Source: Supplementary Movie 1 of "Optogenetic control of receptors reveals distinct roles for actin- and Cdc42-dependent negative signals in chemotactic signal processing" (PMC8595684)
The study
The authors pair a light-controlled G protein-coupled receptor (zebrafish parapinopsina, which needs the cofactor 9-cis-retinal and is switched on by UV and off by light above 530 nm) with a red/far-red FRET sensor for Cdc42 (TomKat), to study signalling from receptors to Cdc42 in human neutrophil-like cells (differentiated PLB-985).

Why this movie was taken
It is part of testing the tool. Three fields of cells are side by side: No Retinal (UV, no cofactor), No UV (cofactor, no UV) and Full System (both). Top row: raw sensor fluorescence, grey. Bottom row: FRET ratio of the same fields, colour scale 0.99 (dark blue) to 1.10 (yellow); a higher ratio reports higher Cdc42 activity. Widefield epifluorescence, 20x. UV pulses over the whole field follow each FRET image during a 100 s period; in the paper's plots, time zero is the last image before stimulation. Printed clocks run from about -13.6 s to about 167 s (121 s for No UV), so the panels are not exactly synchronous. Scale bar 75 µm.

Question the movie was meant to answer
Does the Cdc42 FRET ratio change over time in each of the three conditions, and if so, when?

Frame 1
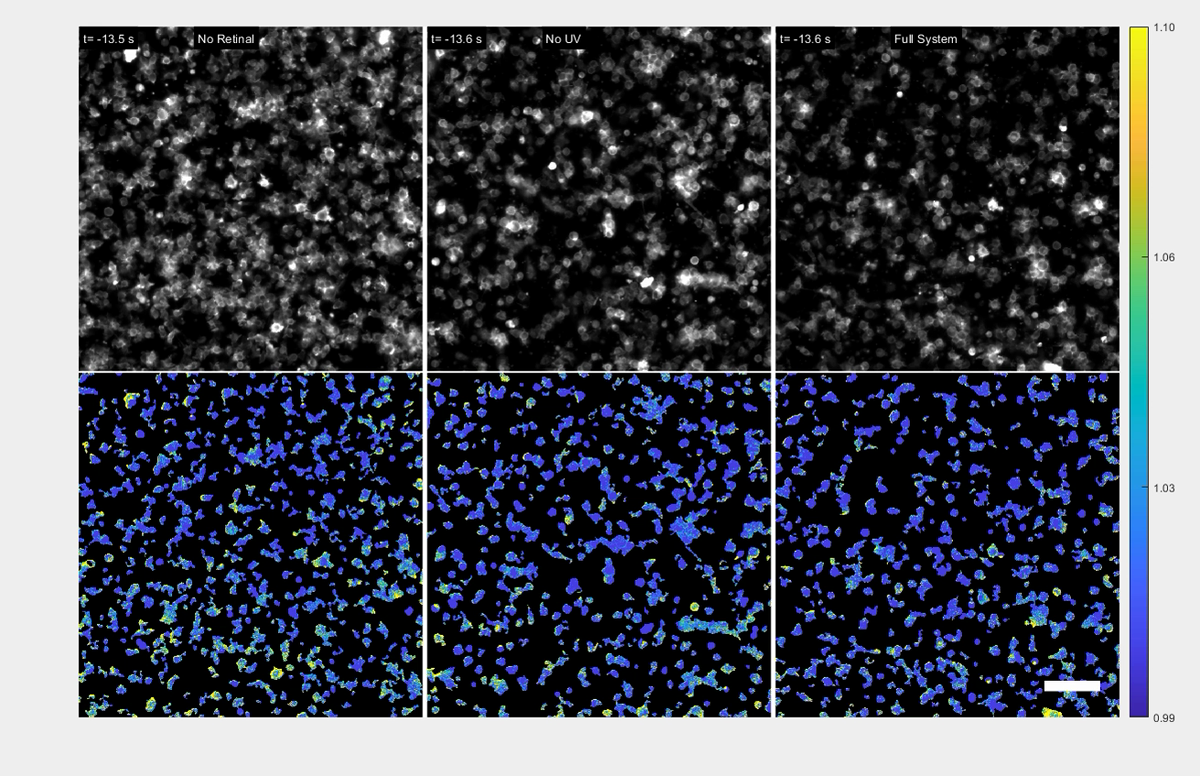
These human neutrophil-like cells carry two added parts: parapinopsina, a Gi-family receptor that becomes UV-switchable once it binds 9-cis-retinal, and TomKat, whose FRET ratio rises when Cdc42 becomes active. In neutrophils, chemoattractant receptors typically act through Gi. The freed Gβγ binds PAK1 and the exchange factor αPIX, which can load Cdc42 with GTP at the cell front (PMC5625764), while GAPs return Cdc42 to its GDP form. The opsin probably enters this same pathway. In HL60 cells with the same receptor and sensor, each FRET image switches the receptor off and the next pulse switches it on again (PMC8595366), so drive here should also be pulsed. The two controls test whether UV alone or cofactor alone can shift the ratio.

The cells are still unstimulated, and most have low Cdc42 activity, near the bottom of the ratio scale. The resting level is not identical: the field average is highest in No Retinal (about 1.017), lower in No UV (about 1.012) and lowest in Full System (about 1.008). A mix of rounded and irregular, extended cells suggests many are already adherent. Scattered cells, rims and clumps read higher, mostly toward one side of each field. This may be spontaneous Cdc42 activity, but weak signal at edges, overlapping cells or uneven illumination could produce it too. Each field is therefore best judged against its own baseline.

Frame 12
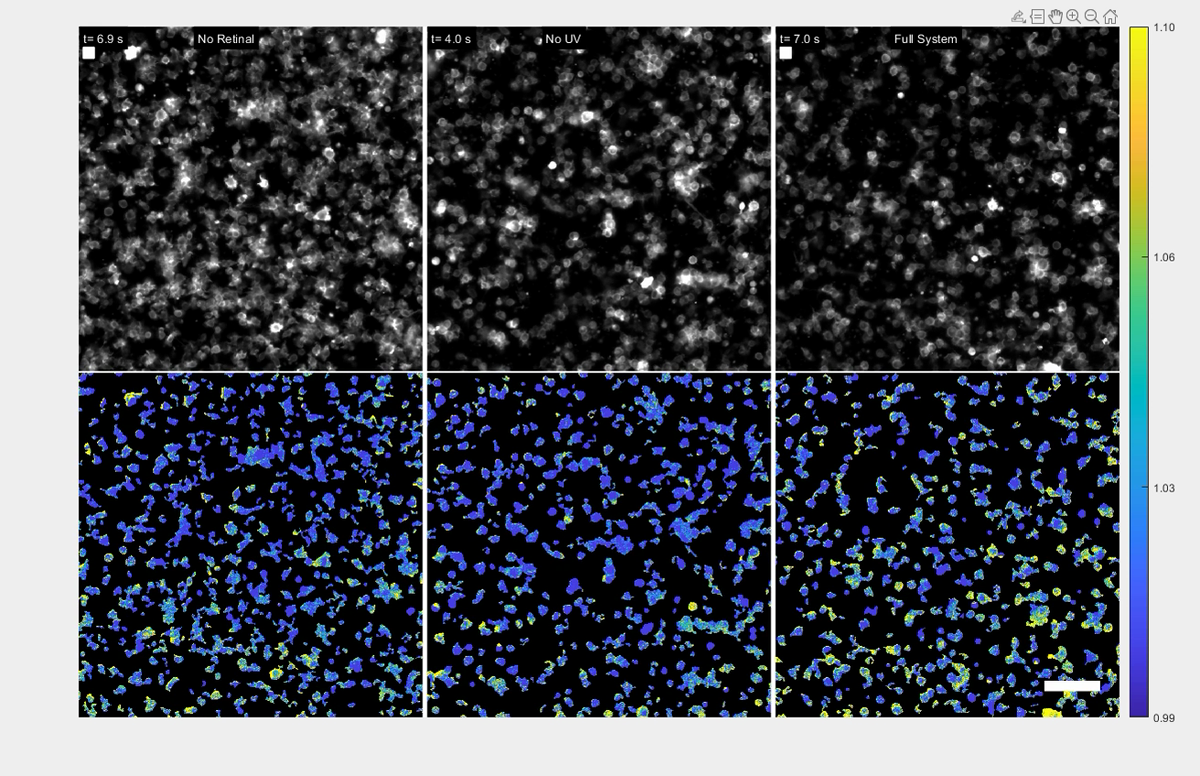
Cdc42 activates across the Full System field within seconds of the first UV pulse. The FRET ratio there holds at baseline through time zero, is already slightly higher at 3.9 s, the first image after pulsing begins, and by 7.0 s the field average has risen by about 0.017. The rise is stronger at cell rims than in cell centres, and many interiors remain low. UV pulses have begun in this field and in No Retinal, yet the No Retinal cells keep their earlier pattern, so UV alone does not produce this rise. No UV also stays flat, although its clock reads only 4.0 s.

This speed fits a short relay using proteins already present: parapinopsina switches on, G proteins release Gβγ, and exchange factors load Cdc42 with GTP. None of these intermediates is visible here. The rim pattern may reflect activation at the cortex, but widefield edges are also sensitive to weak signal and rapid shape change. Cells differ in strength, perhaps through unequal receptor or cofactor levels.

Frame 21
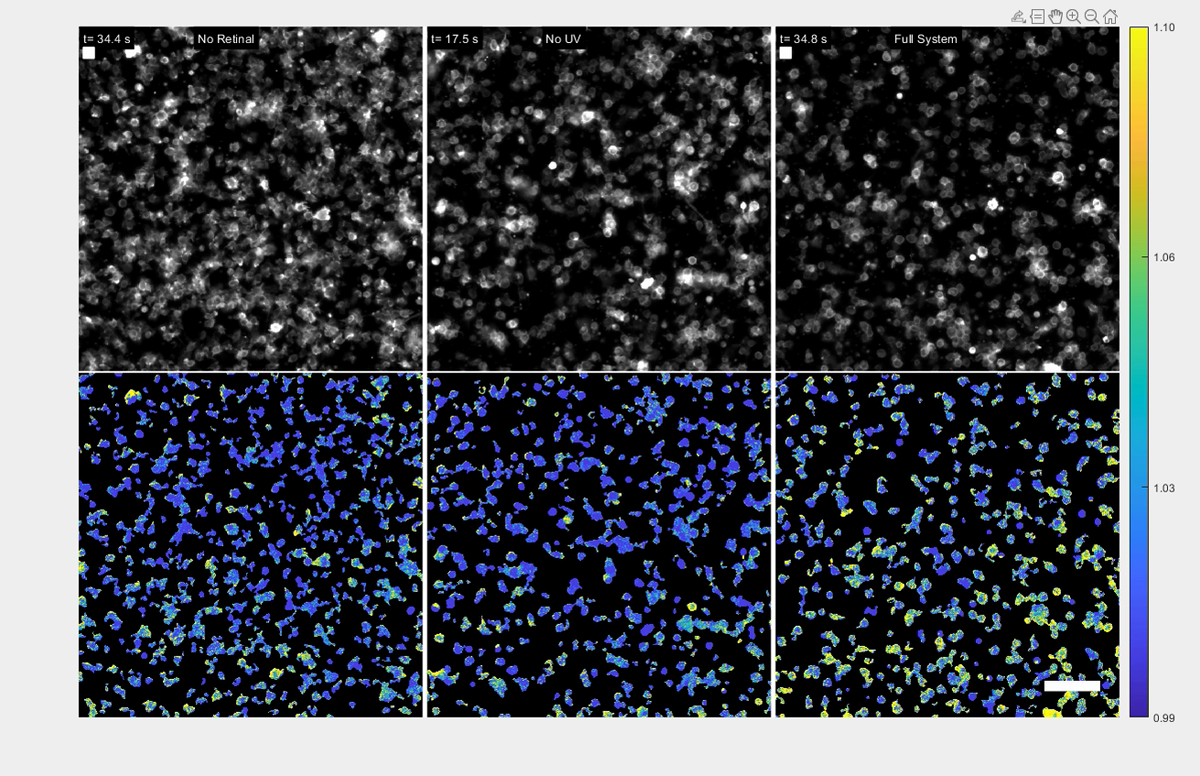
Cdc42 activity in the Full System cells has peaked and begun to fall. The rise slows after 10 s and the field average tops out near 16 s, about 0.03 above baseline; by 34.8 s roughly a fifth of that rise is lost, although UV pulses are still re-arming the receptor. Nearly every part of the field has responded. Cell interiors have almost caught up with rims at the peak, so the signal spreads through the cell after its early rim bias, while a minority of cells stay low throughout. The brightest cells reach the top of the ratio scale, so their true peak may be higher.

A decline this early, under continued pulsing, suggests that GTP loading by exchange factors is being overtaken by GAPs or damped upstream within tens of seconds.

No Retinal cells keep their baseline pattern after about 34 s of UV, so UV alone still does not activate Cdc42. No UV cells are also flat at 17.5 s, past the time when Full System cells had risen and peaked, which makes that control stronger than before.

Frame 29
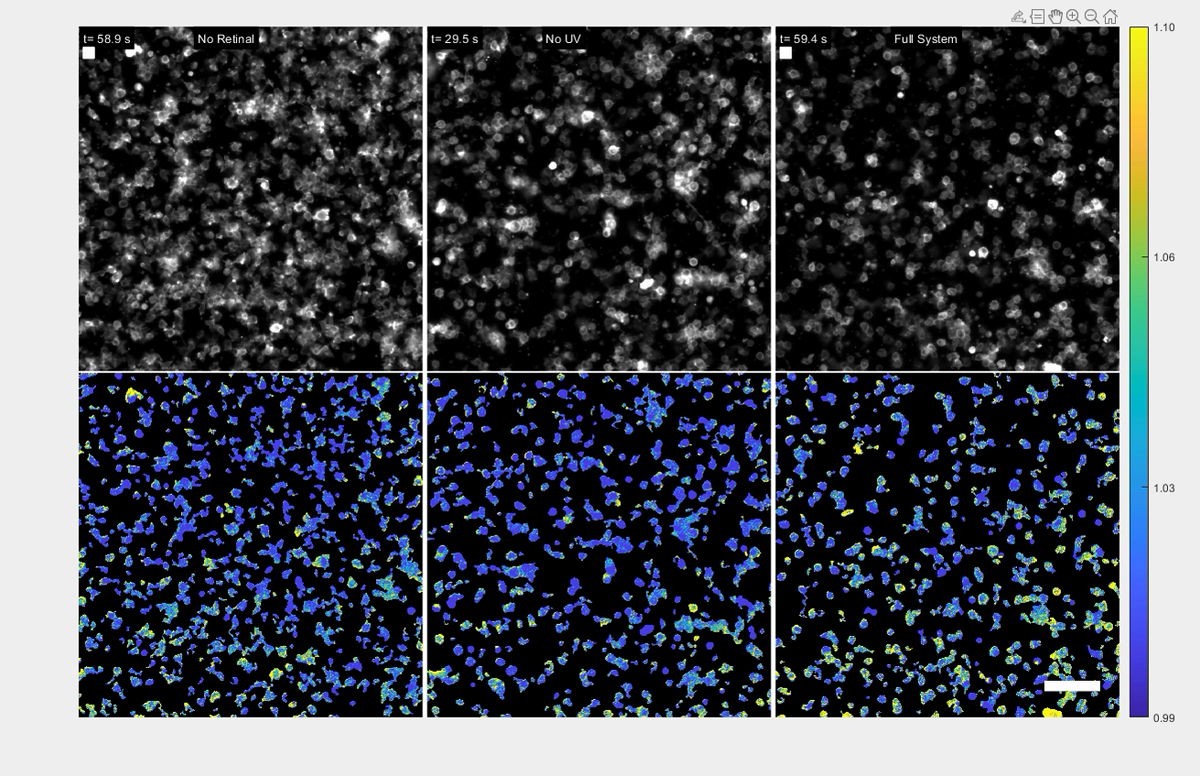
Cdc42 activity in the Full System cells keeps falling although UV pulsing continues, so the response is a transient and not a held plateau. Between 34.8 and 59.4 s the field average drops steadily, from about four fifths to about three fifths of the peak rise. Fewer cells keep high rims and more interiors are low, although a subset stays elevated, so the decline is partial and uneven.

This looks like adaptation. GTP hydrolysis on Cdc42 must now outpace loading, probably because GAPs are engaged, exchange-factor input has weakened, or the receptor is desensitizing; in zebrafish pineal cells a receptor kinase helps inactivate light-activated parapinopsin (PMC7881645). Fewer receptors re-armed per pulse would look the same, and this movie cannot separate these. Simple sensor bleaching is less likely, since No Retinal cells, pulsed for about as long, show no matching fall.

No Retinal stays at its baseline pattern through 58.9 s, as does No UV through 29.5 s, which now covers the Full System's rise and peak.

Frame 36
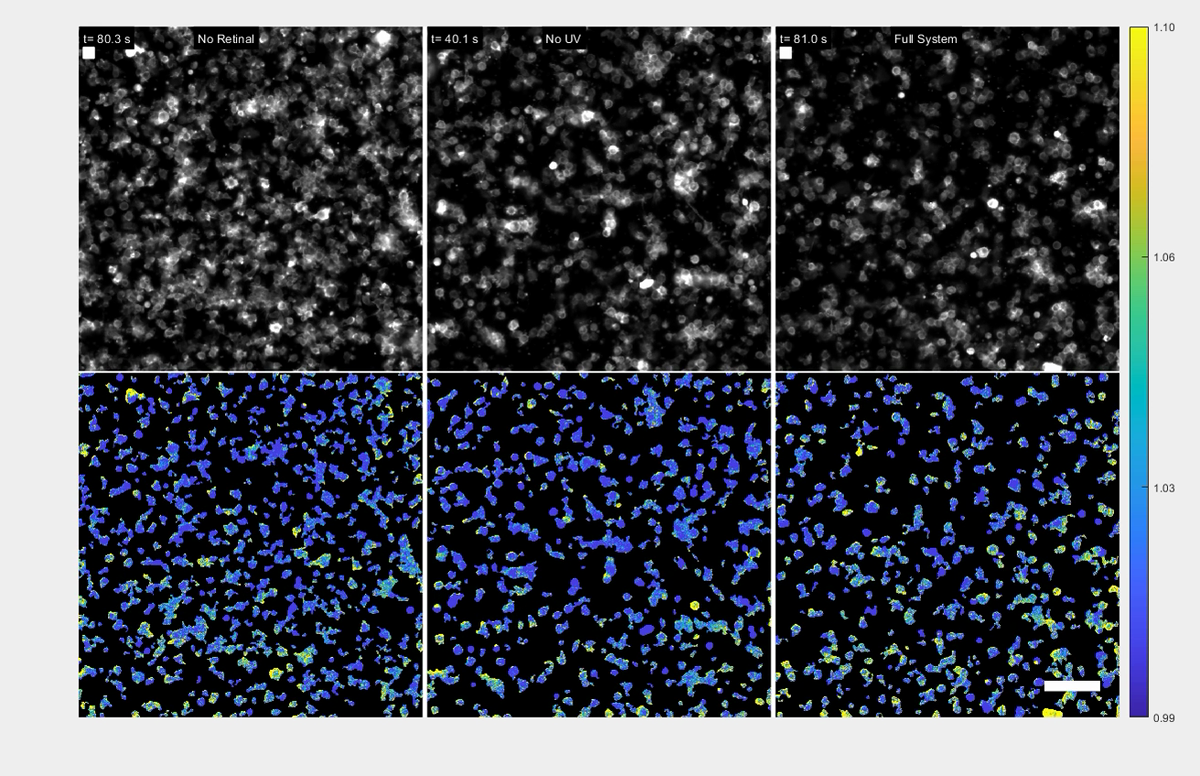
Cdc42 activity in the Full System cells is still declining under continued UV pulsing, only a little more slowly than before. Between 59.4 and 81.0 s the field average drops from about 60% to about 44% of the peak rise, and more interiors and rims return toward baseline. No second rise appears, which supports continuing adaptation: GTP loading and GAP-driven hydrolysis have not yet reached a new balance, and receptor input may be damped as well. Whether the remaining input still holds Cdc42 above baseline can be tested when the pulses stop.

The subset I called still elevated needs caution, because high-ratio cells cluster toward the same side of the field in all three conditions and did so before stimulation. Some of that signal is probably uneven illumination or background. It is not all of it, since the brightest group near the Full System field edge also rose with UV and remains above its own starting level.

No Retinal cells shift and change outline under UV, so they remain motile, but their overall ratio stays flat through 80.3 s. No UV cells are also essentially unchanged at 40.1 s.

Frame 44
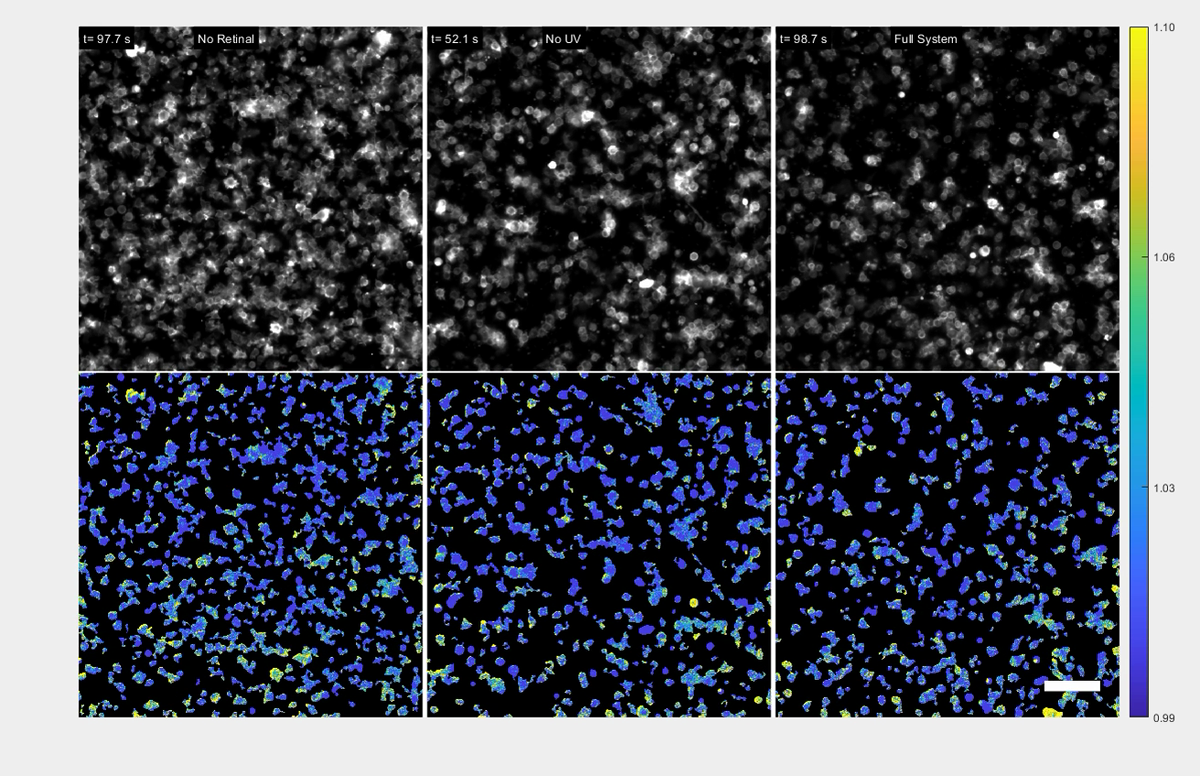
Cdc42 in the Full System cells is losing the receptor input that kept it partly active. The decline under pulsing flattens, with activity near 40% of the peak rise by 90.4 s. The UV marker then disappears between the 90.4 and 93.5 s images; the ratio holds through 94.2 s and drops steeply from 95.7 s, so by 98.7 s less than a fifth of the peak rise remains, more cells are uniformly low and fewer have high rims. Adaptation was therefore only partial, and the pulses were still holding Cdc42 above baseline.

The sensor's excitation light has probably switched parapinopsina off with no UV to re-arm it. Gβγ would then be recaptured by Gα, exchange-factor input would drop, and GAPs would clear the remaining Cdc42-GTP. A fall within seconds implies that all these steps turn over quickly. The very bright cells near the field edge read high before stimulation too, but they rose with UV and have now begun to dim, so they appear to respond to the receptor on top of a raised background.

No Retinal cells show no matching fall when UV ends, which argues against a UV artefact. No UV stays flat through 52.1 s.

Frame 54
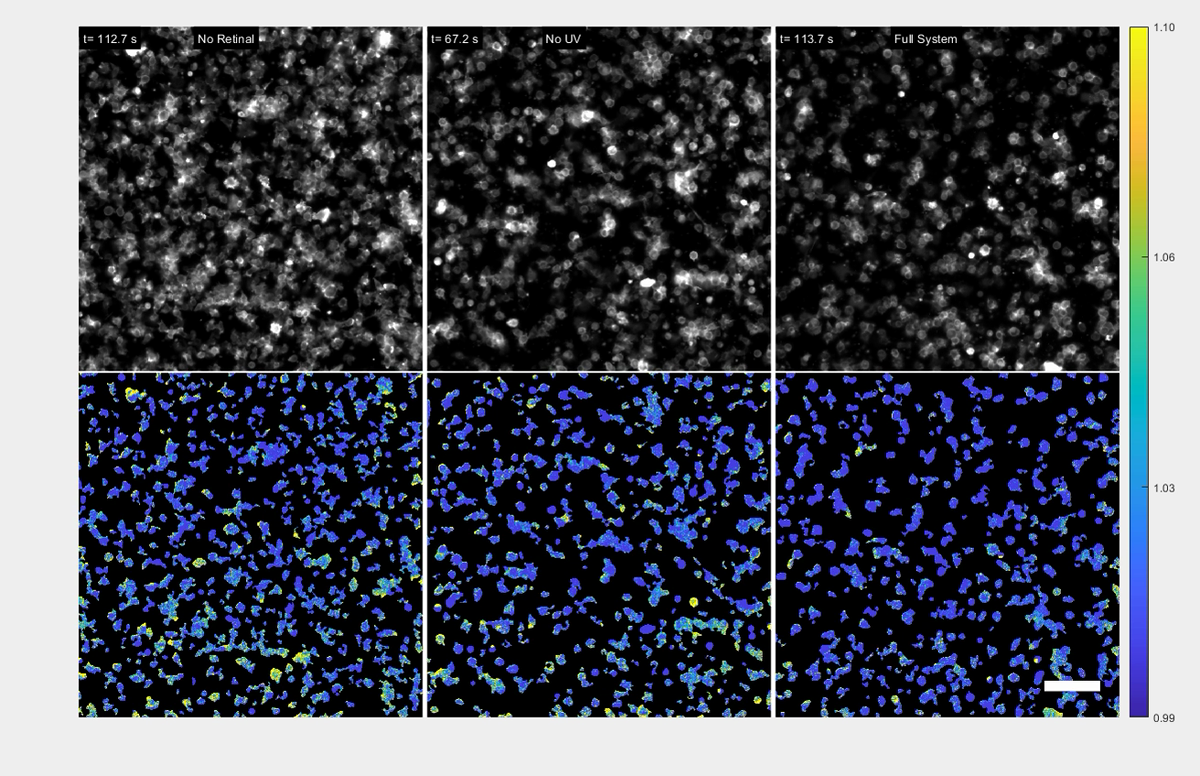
Cdc42 in the Full System cells switches off completely and then passes below its starting level. The field average returns to the unstimulated baseline by about 106 s, 13 to 16 s after the last UV marker, and goes on falling, so that by 113.7 s it sits below baseline by about a tenth of the peak rise. Interiors are almost uniformly low and only scattered rims remain high. This is faster and more complete than the decline during pulsing, as expected if exchange-factor input has collapsed and GAPs clear the remaining Cdc42-GTP.

The dip suggests that inhibition built up during stimulation outlasts the input. In HL-60 cells driven by light through PI3K, Rac likewise falls below its unstimulated level after the stimulus and a delayed inhibitor explains it (PMC12874148); a similar loop on Cdc42 is a guess here. Sensor bleaching is a weaker explanation because neither control drops at this time.

The very bright edge cells have dimmed below their own starting ratio as well, which fits the same loss of receptor input, although movement or background could contribute.

No Retinal cells change outline but show no matching fall, and No UV stays flat through 67.2 s.

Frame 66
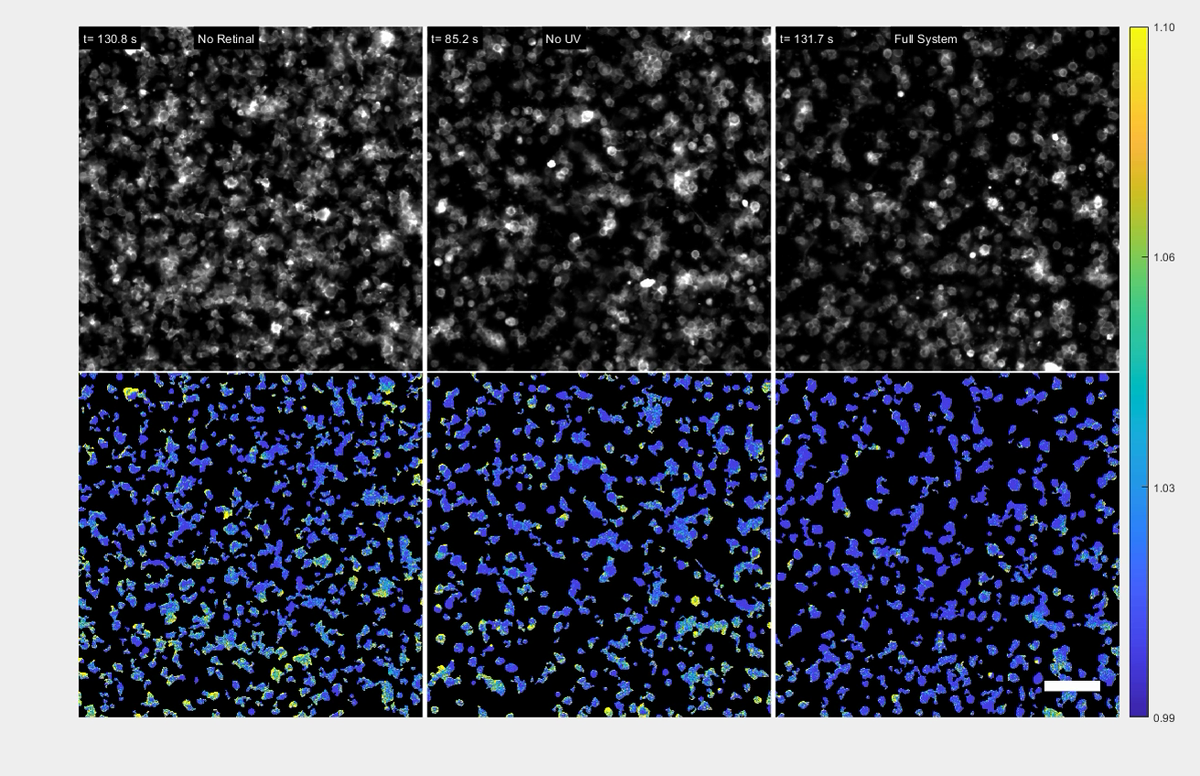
Cdc42 in the Full System cells drifts down slightly further and then reaches a floor below its resting level. Most of the remaining fall comes before about 125 s, and by 131.7 s the field average lies below the unstimulated baseline by about an eighth of the peak rise. Interiors remain low, with only scattered rims and a few cells near the field edge reading higher, and no second wave appears. Without UV, parapinopsina probably stays off, since each round of sensor imaging should reset any receptor still active, so GAPs meet little receptor-driven GTP loading.

If inhibition built up during stimulation is holding Cdc42 below its resting level, the ratio should creep back up as that inhibition decays. No recovery appears in these 18 s, so the inhibition is slow to fade, or a small lasting offset such as bleaching in this field contributes.

No Retinal cells keep changing outline while individual rims brighten and dim, probably from spontaneous Cdc42 activity or edge effects during movement, without a field-wide shift. No UV cells stay flat through 85.2 s, so repeated imaging with cofactor present does not visibly drive the ratio down.

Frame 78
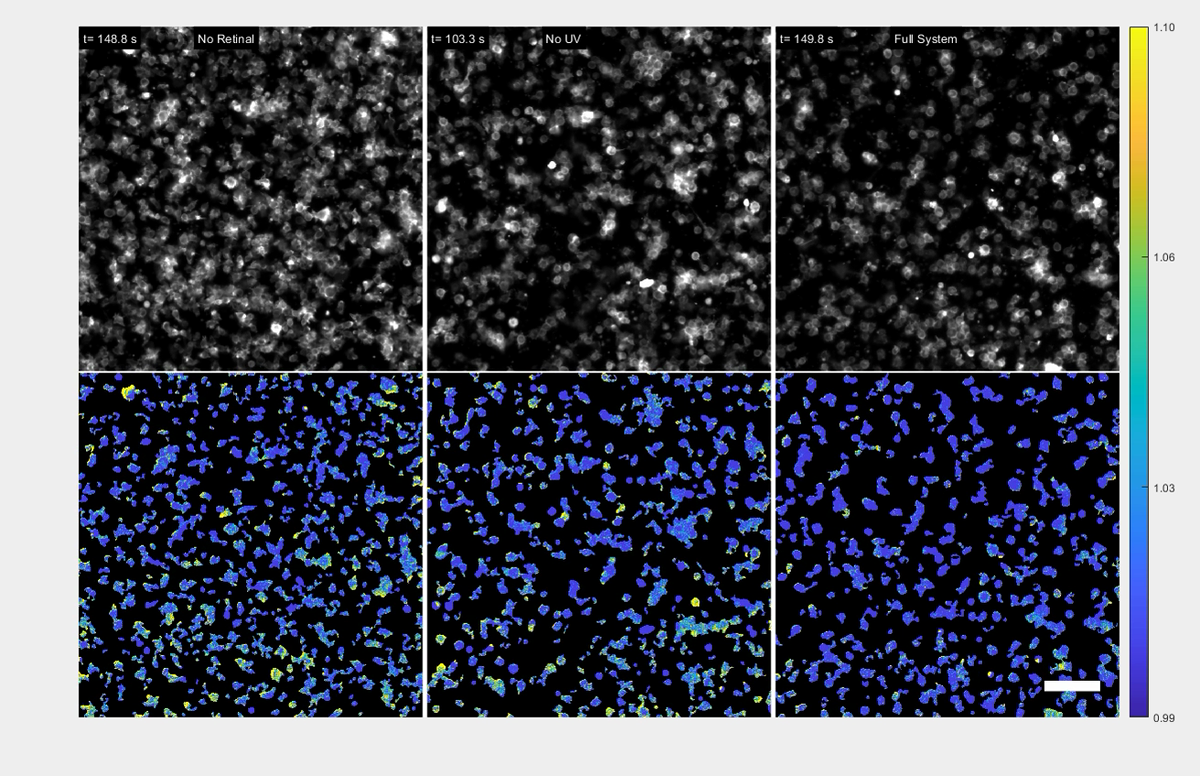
Cdc42 in the Full System cells stays at its low floor, with no measurable change between 131.7 and 149.8 s. Interiors remain low, and the few higher rims and cells near the field edge persist without spreading. Activity has stayed under its pre-stimulus level for over 40 s, whereas the return to that level after the last pulse took only about 13 to 16 s. A simple return to baseline therefore does not fit: most of the field reads lower than before stimulation. Inhibition left over from stimulation that is slow to fade would explain it, though slow drift particular to this field is not excluded.

No UV cells are flat through 103.3 s, so this control now outlasts the Full System's whole pulsing period and covers most of its switch-off. Cofactor plus imaging light therefore reproduces neither the rise nor the fall. No Retinal cells keep changing outline, with local rims brightening and dimming, but show no field-wide shift beyond a very slight downward drift. Spontaneous, local Cdc42 cycling probably continues in these motile cells, although edge effects could look similar.

